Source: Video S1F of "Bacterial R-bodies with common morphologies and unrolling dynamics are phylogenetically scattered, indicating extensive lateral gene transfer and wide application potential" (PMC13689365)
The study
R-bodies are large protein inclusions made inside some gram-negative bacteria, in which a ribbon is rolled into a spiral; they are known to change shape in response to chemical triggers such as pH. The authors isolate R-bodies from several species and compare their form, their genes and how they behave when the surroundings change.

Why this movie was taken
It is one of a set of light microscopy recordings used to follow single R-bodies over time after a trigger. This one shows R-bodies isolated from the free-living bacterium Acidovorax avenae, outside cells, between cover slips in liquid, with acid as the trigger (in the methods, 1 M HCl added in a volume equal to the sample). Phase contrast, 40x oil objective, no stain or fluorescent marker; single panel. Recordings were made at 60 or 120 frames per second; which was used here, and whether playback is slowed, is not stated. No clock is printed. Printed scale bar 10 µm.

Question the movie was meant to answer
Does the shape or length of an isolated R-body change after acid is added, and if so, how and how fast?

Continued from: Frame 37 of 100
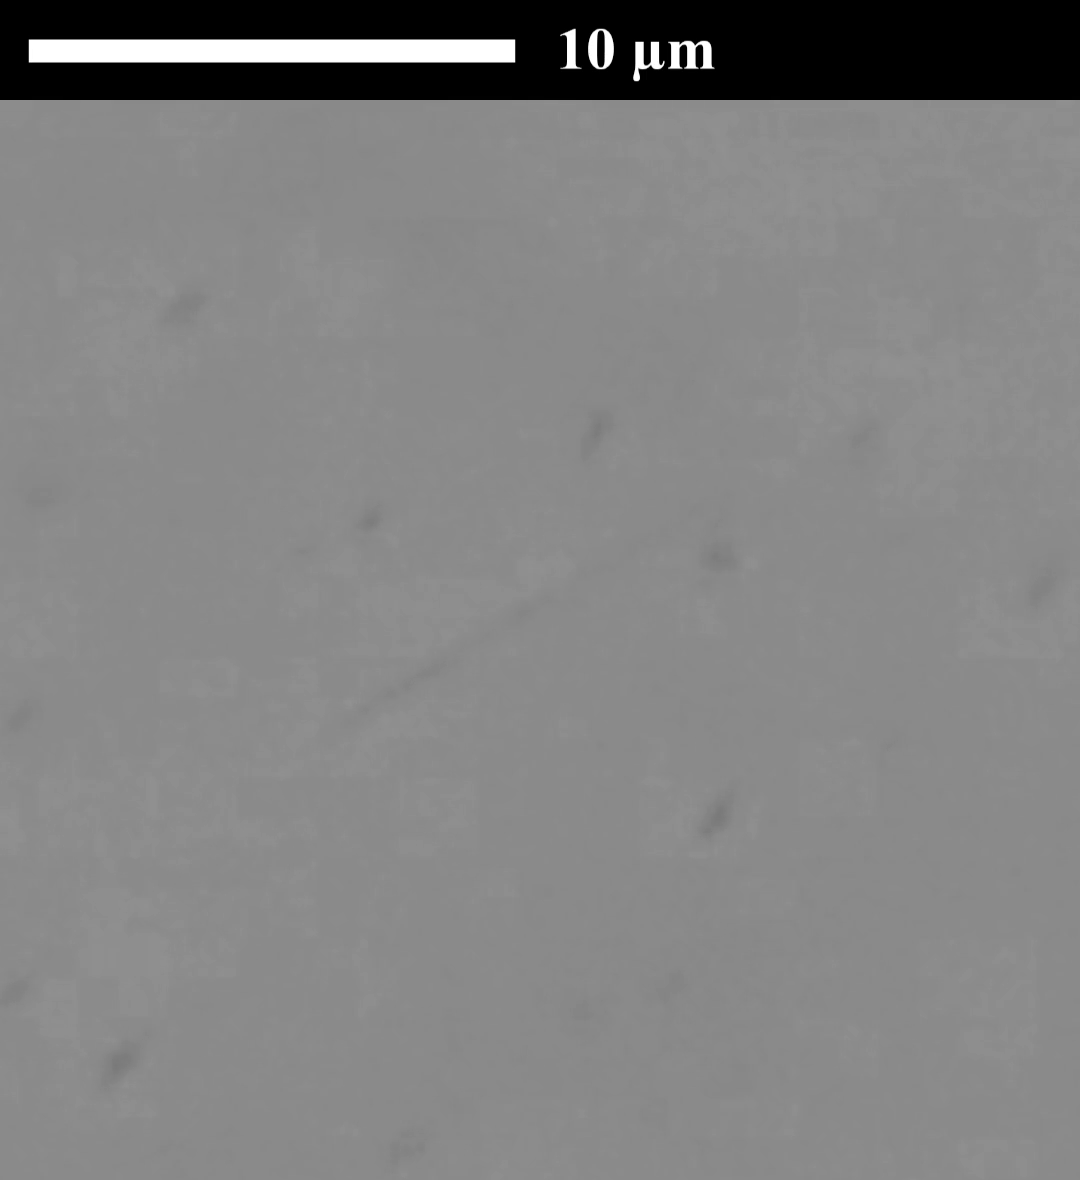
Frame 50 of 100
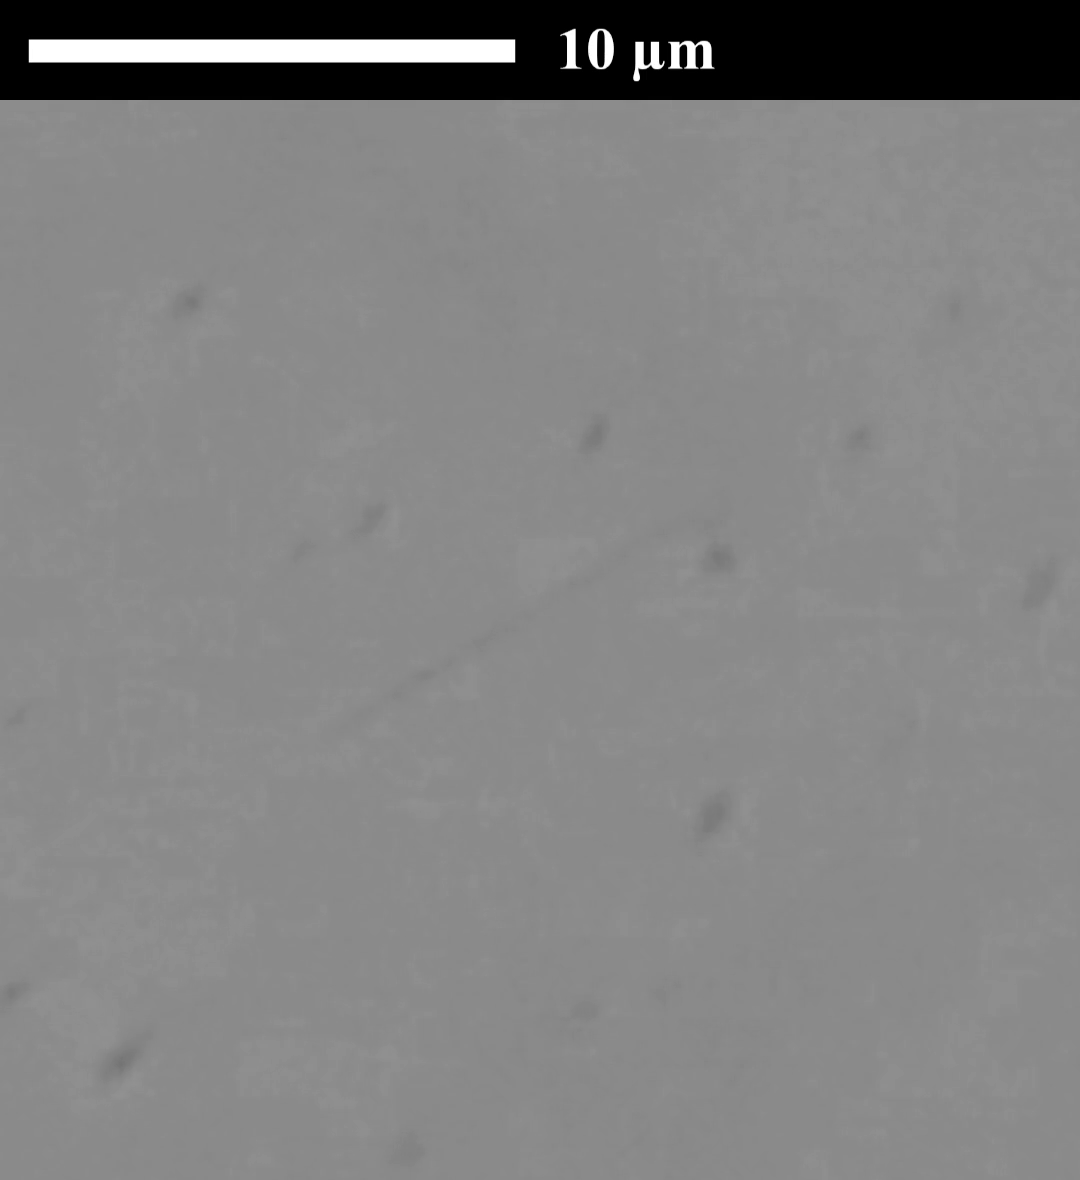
The opened R-body has reached a steady state: its tip stays about 8.2–8.4 µm from the original site, so extension has not resumed. With its upstream end, now clearer, it measures 9–10 µm. Flow has not dislodged it: an elongated body, roughly 2 µm long, passes at about 1.1 µm per frame, lying partly across its path. Lasting attachment therefore fits better than slow drift.

The upstream end appears slightly flatter than the rest, bending by about 0.5 µm toward the right central body. That could be a flexible ribbon leading to an anchor there, or a tilted end; no join is resolved. If the bend is real, a rigid, perfectly straight tube is less likely.

The stationary bodies stay compact, but their contrast has risen steadily to about one and a half to two times its value at frame 30 or so, and several that could not be seen before are now visible. Because old and new bodies change together, a focus shift is the simplest cause, and it also explains why the strand's upstream end has become visible. No R-body has opened among them. No clear drifting body remains in the latest frames, so whether flow continues is uncertain.

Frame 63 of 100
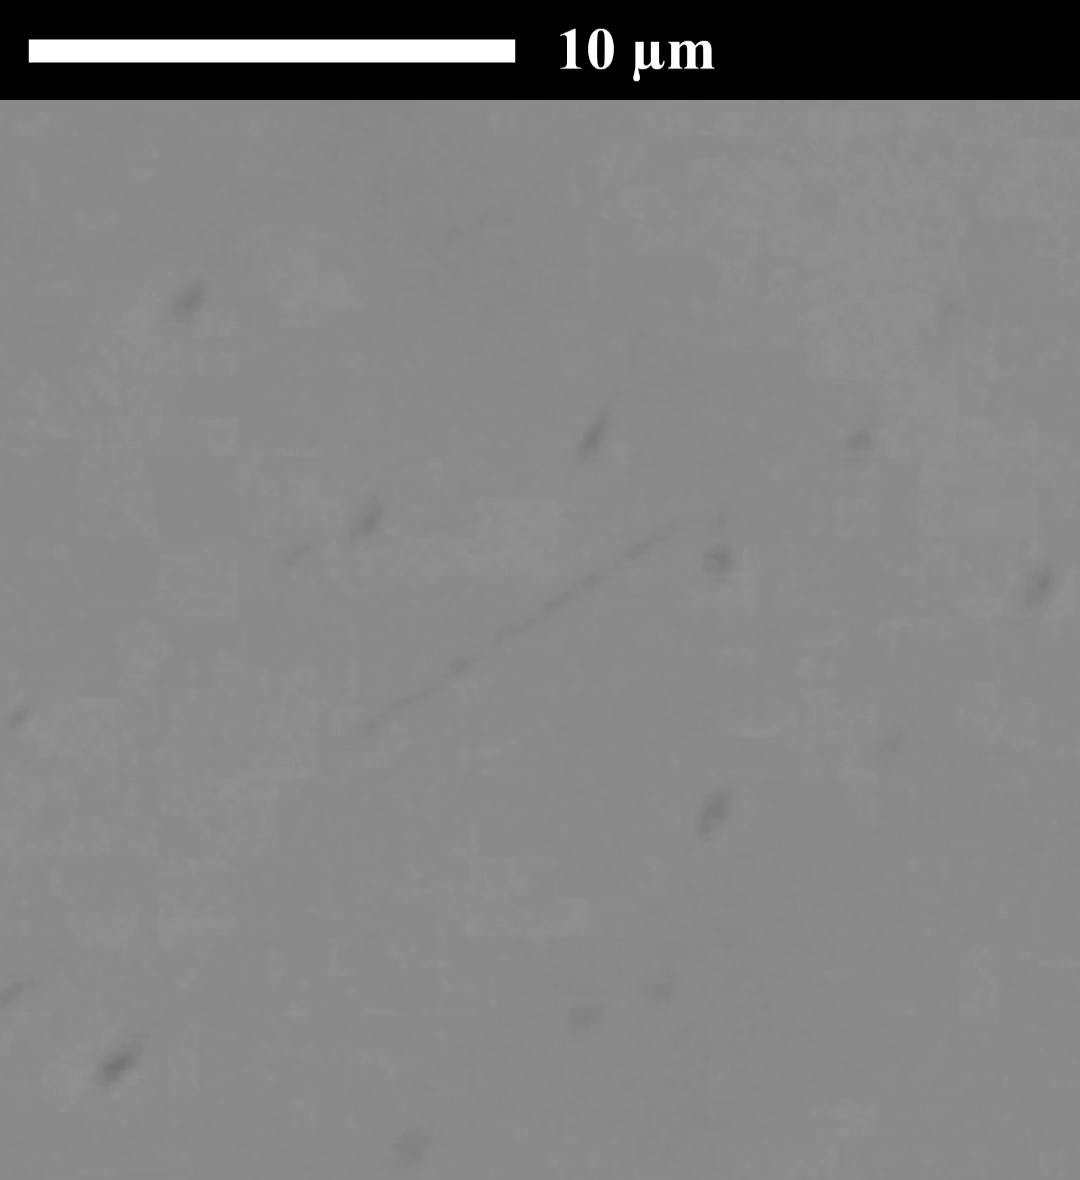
The opened R-body stays held and extended, with no further response to acid. Its tip remains about 8.1–8.3 µm from the original site and its upstream end is where it was, so its length is unchanged at 9–10 µm. A ribbon rolling back up should shorten and leave a growing compact body at one end, and neither happens.

What changes is its angle. Late in the interval the strand turns by roughly 2°, carrying the downstream end sideways by 0.2–0.3 µm while the upstream end moves by less than 0.1 µm. The strand stays straight as it turns, so it behaves like a fairly stiff or taut rod pivoting on an upstream anchor, with a free tip that is not stuck to the glass. The upstream end lies just short of a small spot beside the right central body. The spot recurs in most frames, so it is probably a real structure that could be the anchor or the ribbon's own end, but no join is resolved.

No body drifts through to show whether liquid is still moving. The other stationary bodies remain compact and keep their places.

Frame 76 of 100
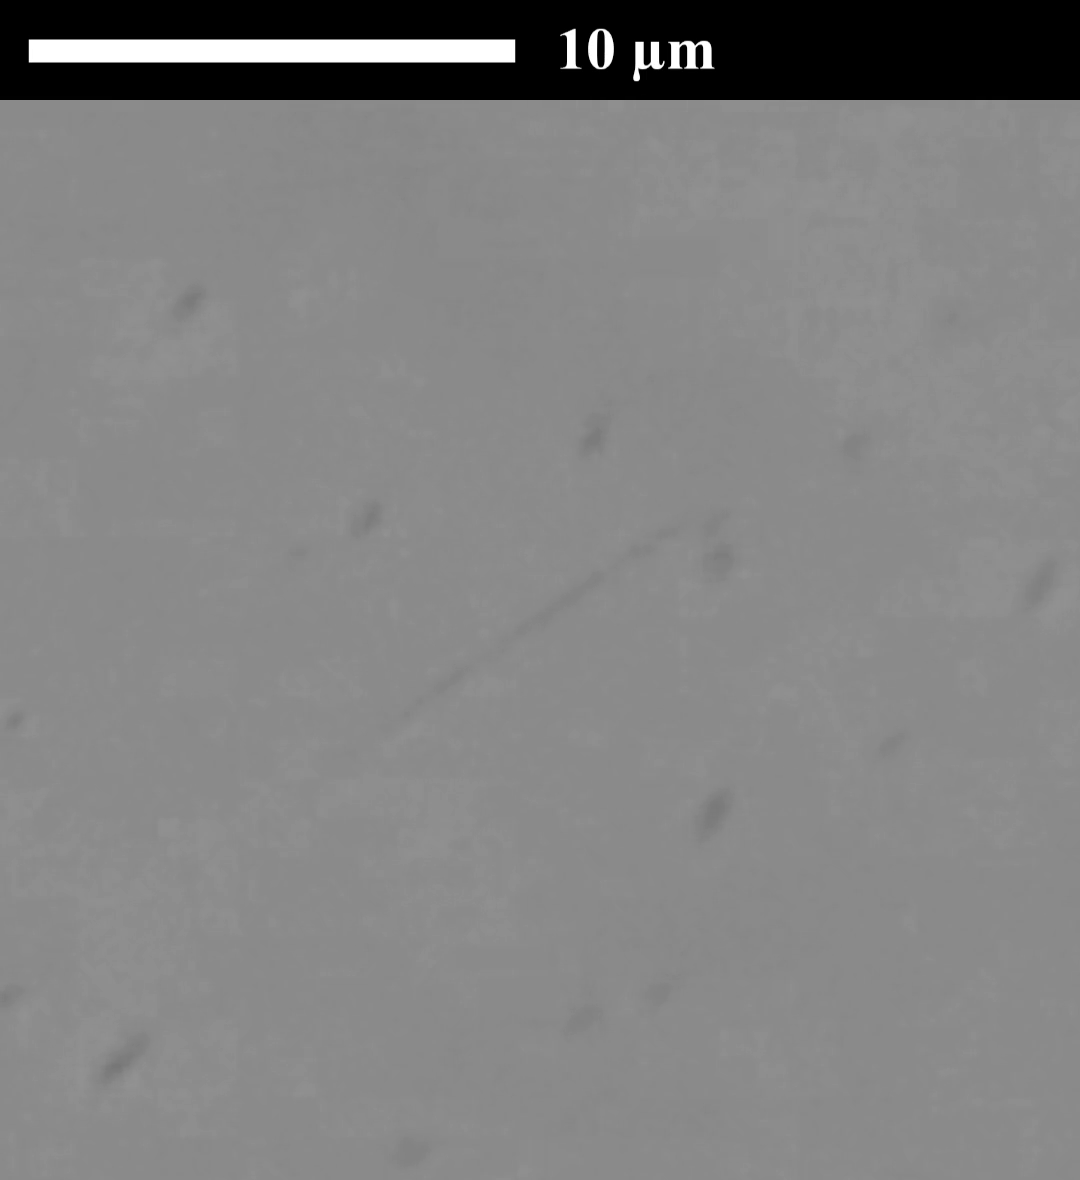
The opened R-body has neither rolled up nor extended further; it keeps pivoting about its upstream end. The strand now lies about 3° from the line it held around frame 50, which carries its downstream end 0.3–0.4 µm to one side, while the upstream end moves by less than 0.1 µm. Neighbouring stationary bodies shift by less than 0.1 µm over the same frames, so the field is not turning. The strand departs from straight by less than 0.1 µm, so there is little sign of bending. Weak flow or thermal motion could swing a strand that is anchored upstream and free at its tip. That straightness favours a stiff structure or one kept taut by flow over a slack filament.

The downstream tip fades in and out as it swings, probably by tilting through focus, so shorter readings are not contraction. The upstream end again flattens toward the faint spot beside the right central body and in several frames nearly meets it: the spot could be an anchor or the ribbon's own end, although no join is resolved.

The other bodies remain compact, so there is still no shared acid response, and no drifting body reveals whether liquid is moving.

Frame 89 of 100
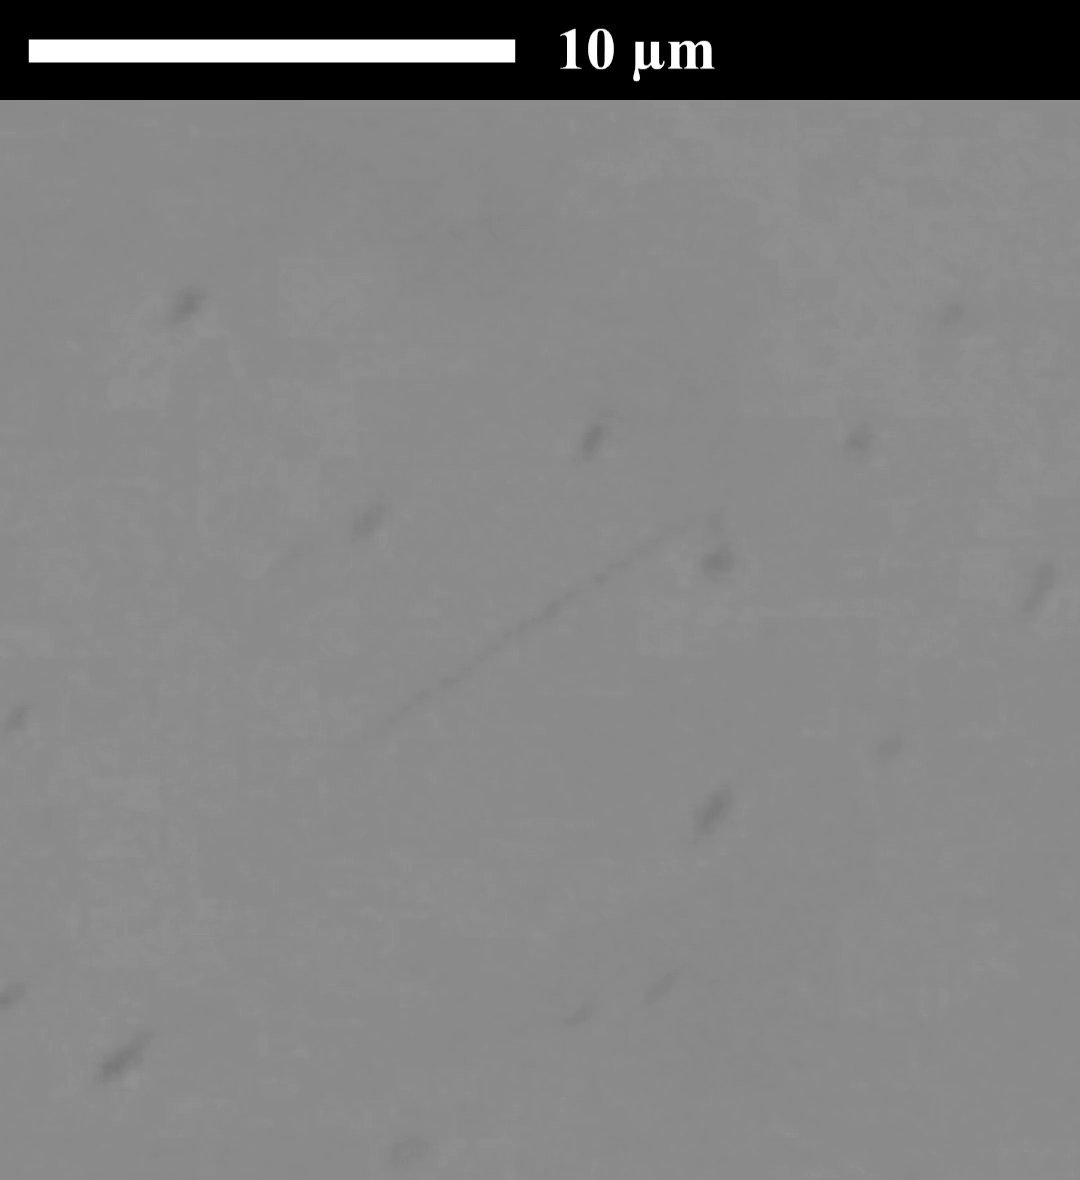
The opened R-body stays extended and held, with only small changes that look passive. The strand swings about 1° farther until roughly frame 81 and then comes back, so by now its downstream end is close to where it lay at frame 76. A movement that goes out and returns fits thermal motion or weak liquid motion of a strand pivoting on an upstream anchor, better than lasting deformation. It stays almost straight, within about 0.1 µm. The tip is still about 8 µm from the original site, supporting the view that shorter readings reflected a faded tip. The upstream end still points to the faint spot beside the right central body, but no join is resolved.

The strand reached its full reach within about six to eight frames, then has held for nearly sixty. This fits a quick switch into a shape that is stable while acid remains, as known from *Caedibacter*. A filament that drifted in and stuck is less likely, because the strand lengthened from a compact body that disappeared. The other bodies remain compact, and none drifts through to show flow.

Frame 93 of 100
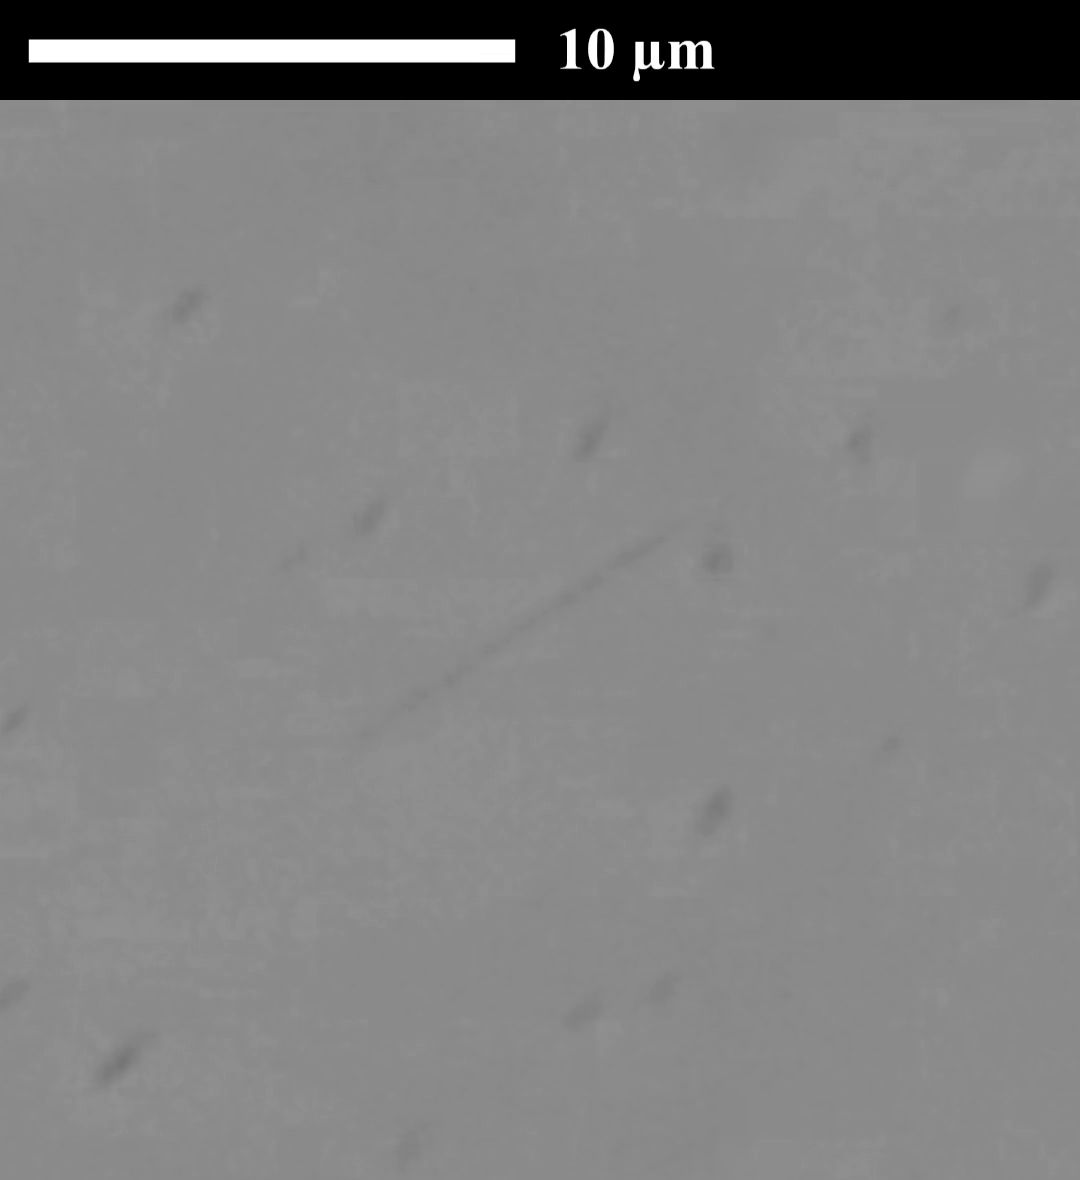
The opened R-body stays extended and held, with no sign of rolling up or further opening. Its tip remains about 8 µm downstream of the original site; the traceable length varies with no trend as the faint ends come and go, and no compact body gathers at either end as it would if the ribbon were recoiling.

The upstream end still flattens toward the faint spot beside the right central body, most clearly midway through the interval when the two almost join, but by the end the piece between them is close to background again while the spot itself remains. A flexible, anchored end moving slightly through focus could do this, but so could noise at this contrast, so the link to the spot remains unproven.

The other bodies stay compact and in place, their outlines varying only within flicker. Either these are not R-bodies able to respond or acid has not triggered them; one held strand cannot settle which. Nothing drifts through to reveal flow.

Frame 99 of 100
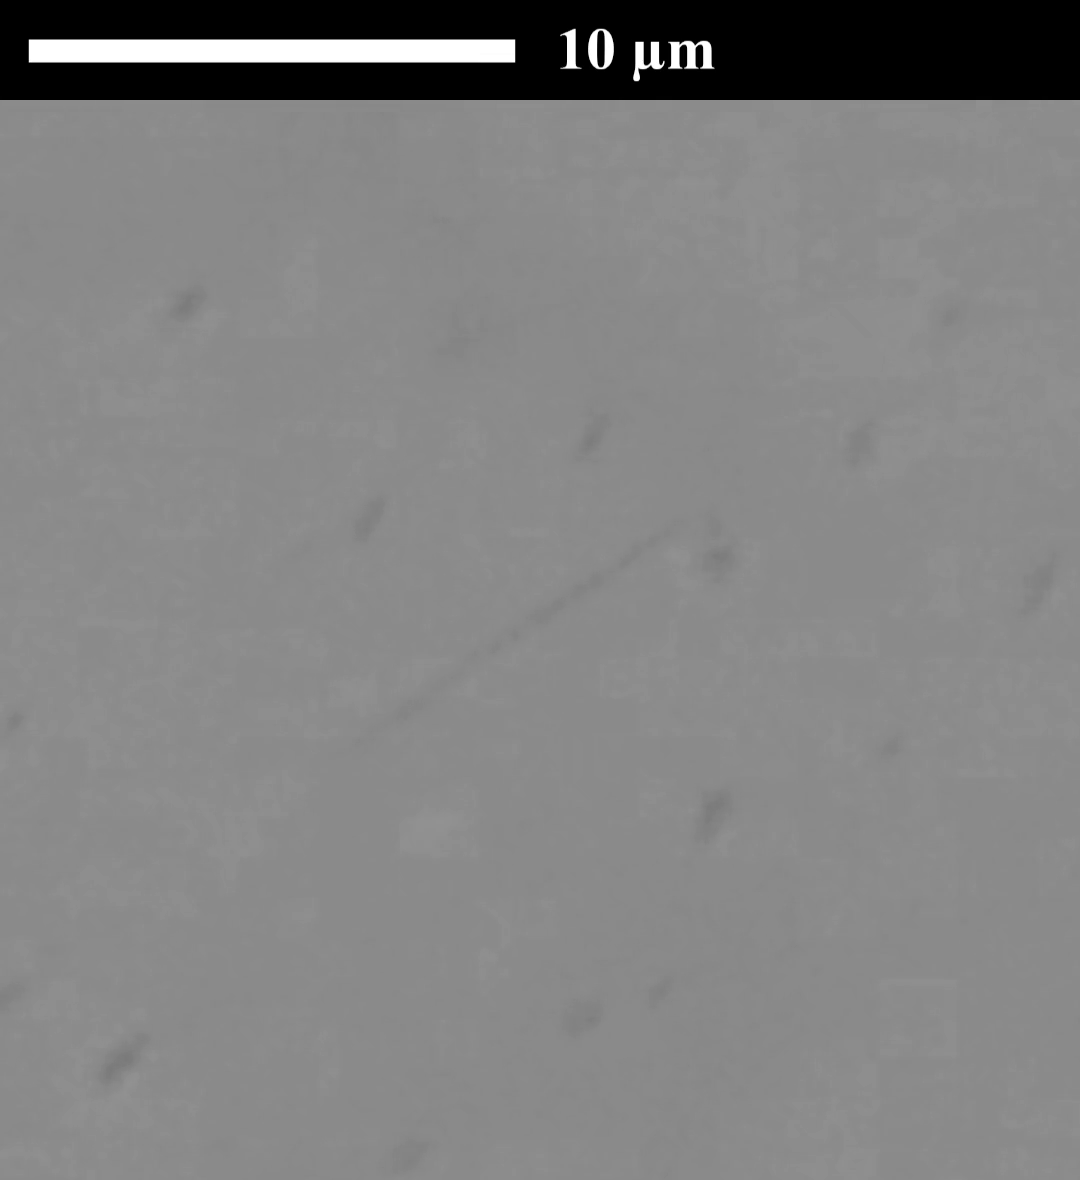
Liquid is moving past the opened R-body again, or never stopped, and the strand stays held against it. A faint, blurred body, probably out of focus, becomes visible upstream by frame 97 and drifts at roughly 1.2 µm per frame in the same direction as earlier bodies, almost parallel to the strand. The strand keeps its place and a length of 8.5–9.5 µm, depending on whether the faint upstream hook is counted, so attachment is still the better reading. Because flow runs along it, its straightness fits a ribbon drawn taut as well as a stiff tube.

The upstream end once more reaches toward the faint spot beside the right central body. This repeats often enough to make an anchor there plausible, but no join is resolved.

The ribbon shows no recoil, and the stationary bodies remain compact. The movie therefore offers one R-body that probably opened, growing from a compact body into a strand over a few frames, and no shared response to acid.

